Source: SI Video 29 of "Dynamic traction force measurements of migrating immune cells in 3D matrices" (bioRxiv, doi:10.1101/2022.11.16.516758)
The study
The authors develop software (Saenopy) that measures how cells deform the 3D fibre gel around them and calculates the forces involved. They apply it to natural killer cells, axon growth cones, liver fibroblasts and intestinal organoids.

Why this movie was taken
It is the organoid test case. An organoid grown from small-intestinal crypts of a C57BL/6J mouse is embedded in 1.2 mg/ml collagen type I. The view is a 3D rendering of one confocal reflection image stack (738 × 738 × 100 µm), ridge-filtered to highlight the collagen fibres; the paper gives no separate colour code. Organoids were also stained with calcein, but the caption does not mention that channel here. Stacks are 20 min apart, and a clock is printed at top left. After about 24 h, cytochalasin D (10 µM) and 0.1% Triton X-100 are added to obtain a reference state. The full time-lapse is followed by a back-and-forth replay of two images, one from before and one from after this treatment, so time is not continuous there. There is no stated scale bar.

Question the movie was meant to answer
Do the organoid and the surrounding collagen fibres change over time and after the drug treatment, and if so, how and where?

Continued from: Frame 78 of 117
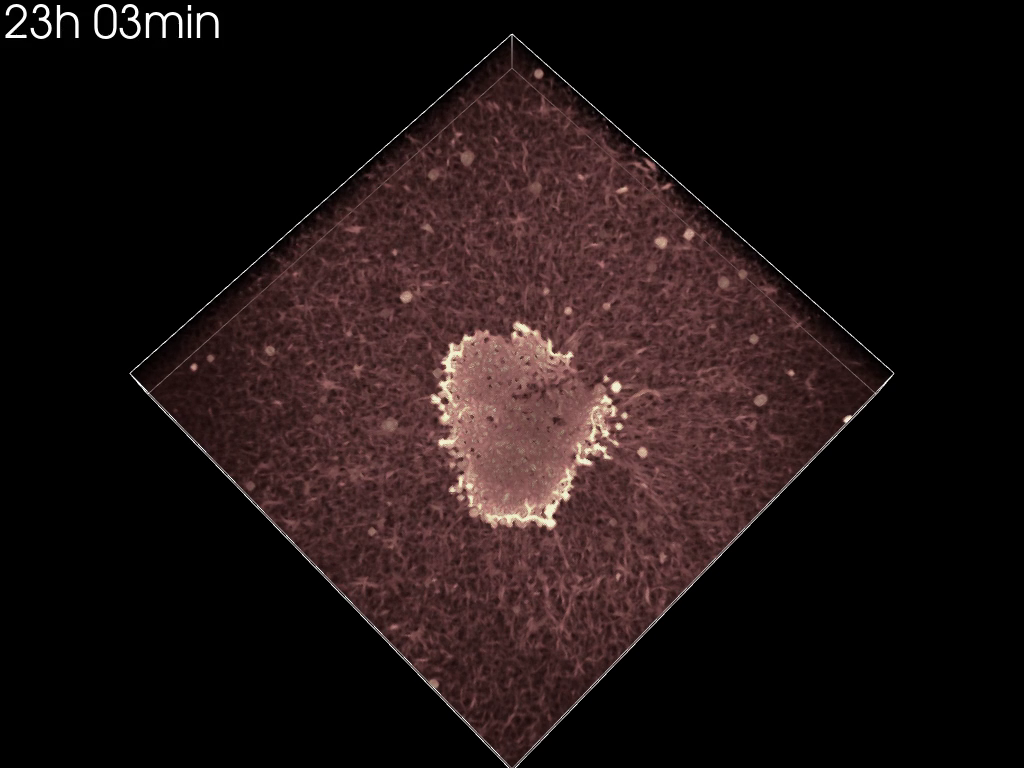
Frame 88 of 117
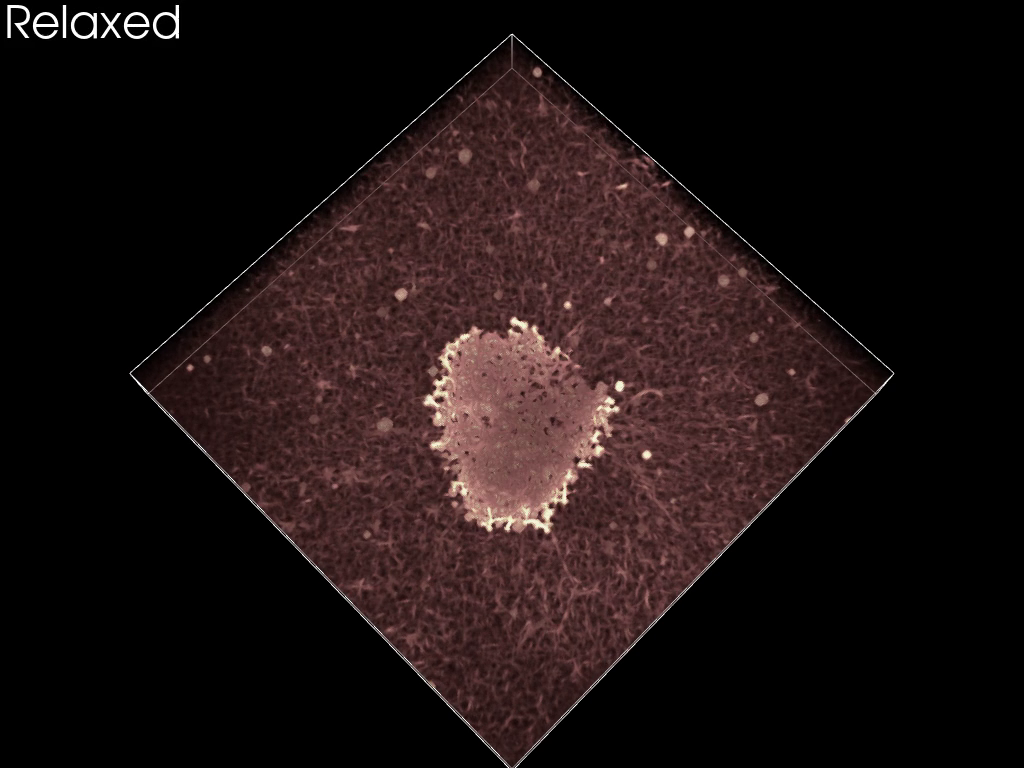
The organoid undergoes no new event here: the replay steps once more from the tensed state to the relaxed one, so the speed of recoil cannot be read from it. The comparison does show how collagen, margin and projections respond once actin is dismantled. Embedded bodies spring outward by about 8 µm just beyond the notch and 6 to 7 µm beside the cluster. The body of the epithelium on the cluster side moves out too, by roughly 4 to 6 µm, so tissue and gel are still travelling together. Only the projections behave differently: at the notch and along the cluster they disappear or draw back, leaving a smoother margin.

The loss of projections fits actin collapse by cytochalasin D and membrane lysis by Triton. Because the tissue edge moves outward with the gel, this pair of images alone cannot separate release of tension from swelling. A curved fibre beside the cluster and some radial ones keep their shape, so cell force no longer maintains them.

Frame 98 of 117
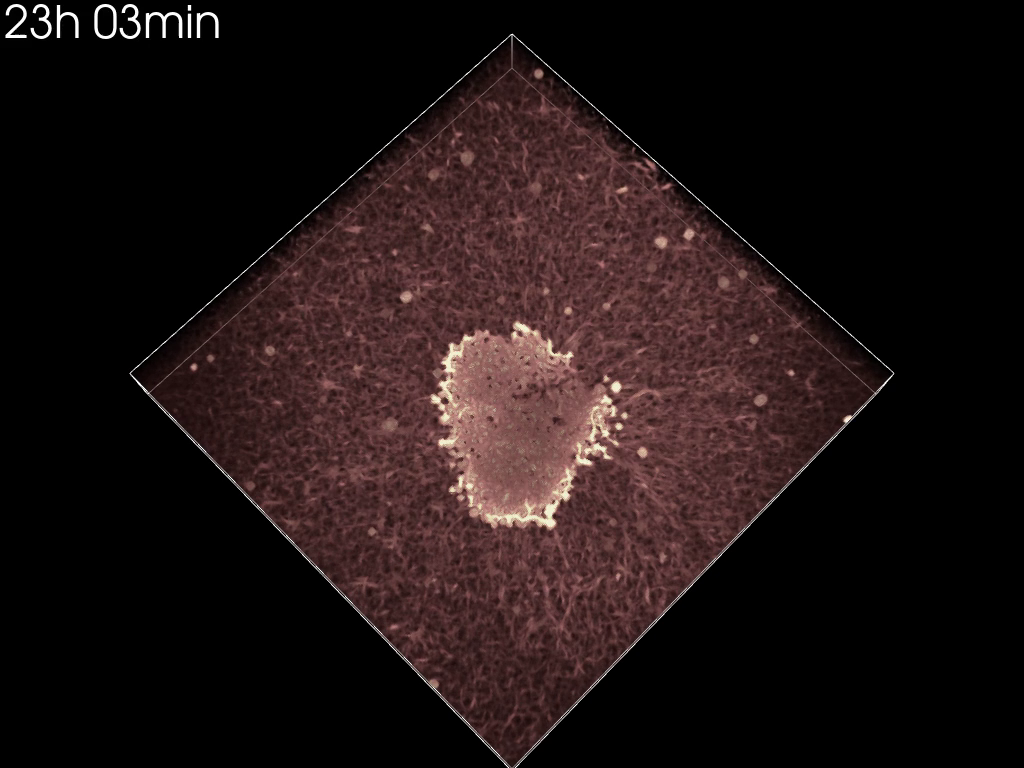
The organoid does nothing new here: the replay goes back from the permeabilised, relaxed state to the living one at 23 h 03 min, so the inward shift is not renewed contraction.

The repeat does bear on where the epithelium pulls. On the opposite flank, embedded bodies sit about 6 to 9 µm closer to the organoid in the living state, and even those near the gel's edge sit about 5 µm closer. Distant bodies beyond the cluster shift only 1 to 3 µm, although tense fibres fan out in that direction. A whole-gel offset of about 3 µm between the two images, toward the cluster side, explains most of this imbalance; the gel had drifted slowly along the same line, away from the cluster, throughout the recording. Allowing for the offset, the living organoid holds nearby collagen inward by about 4 to 7 µm on every side, most over the upper lobe and least on the opposite flank. Traction therefore acts all around the organoid, with only modest differences between flanks.

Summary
The organoid is an intestinal epithelium that grips collagen and pulls it inward, probably through integrins and actomyosin. Once a slow drift of the whole gel is allowed for, the collagen beside it converges by about 2.4 µm on all flanks between 6 h 43 min and 8 h 23 min. It pauses, converges again to about 4 µm by 11 h 43 min, pauses until after 14 h, and reaches about 6 µm by 18 h 23 min. A plateau follows, with perhaps slight slackening by 23 h 03 min. After the first bout the opposite flank contributes least. At the notch, a small round body lengthens into a projection by about 9 h 43 min; this dims near 16 h, re-forms by about 17 h and then persists. The outline hardly changes by eye.

After cytochalasin D and Triton, nearby bodies move outward by roughly 6–9 µm, with less displacement in most distant gel. The average recoil, about 5.5 µm, nearly matches the inward movement since 6 h 43 min, so living cells had been holding elastic tension. Later frames only replay the 23 h 03 min and relaxed states, so neither re-contraction nor recoil speed was observed.

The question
Yes, both change. The movie shows slow convergence of collagen on the organoid (frames 1–42) and outward release all around it after treatment: compare frames 58, 78 and 98 (living) with 68 and 88 (relaxed). The organoid is about 5% wider when relaxed. The notch projection disappears, while radial fibres beside the cluster fade without vanishing.

It answers less well how strongly each flank pulls. Gel drift, and an offset of about 3 µm between the replay images, are as large as the differences between flanks. Tissue swelling could add to the outward displacement, and combining two agents prevents separating actin loss from lysis. Forces and depth displacements cannot be read from this view.

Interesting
1. The organoid contracts in bouts separated by pauses of one to a few hours (frames 6–10 and 16–24). Synchronised changes in contractility would fit; glioblastoma spheroids also pause after a fast start (PMC7192581). Fairly sure of the pauses, not of their cause. Test: live myosin or calcium reporters with tracked beads.

2. The notch projection dims, re-forms and then persists where fibres are aligned (frames 26–42), during a renewed bout of local pull. Aligned collagen may guide a cell that protrudes and pulls repeatedly. Moderately sure of the cycle, less of its cause. Much of the jagged margin on the opposite flank and underside survives treatment (frame 68), so those shapes may be dead-cell remnants or cell–collagen aggregates instead. Test: image F-actin, adhesions and death markers live, adding each agent separately.

3. Position and alignment recover differently. The gel springs back by about as much as it was drawn in, yet fibres at the notch keep most of the radial alignment they gained, while those beside the cluster lose about a third. Lasting rearrangement of uncrosslinked collagen (PMC2691583) could explain the notch. Moderate to low confidence, because image contrast also changes. Test: crosslinking or protease inhibitors, with imaging from embedding.

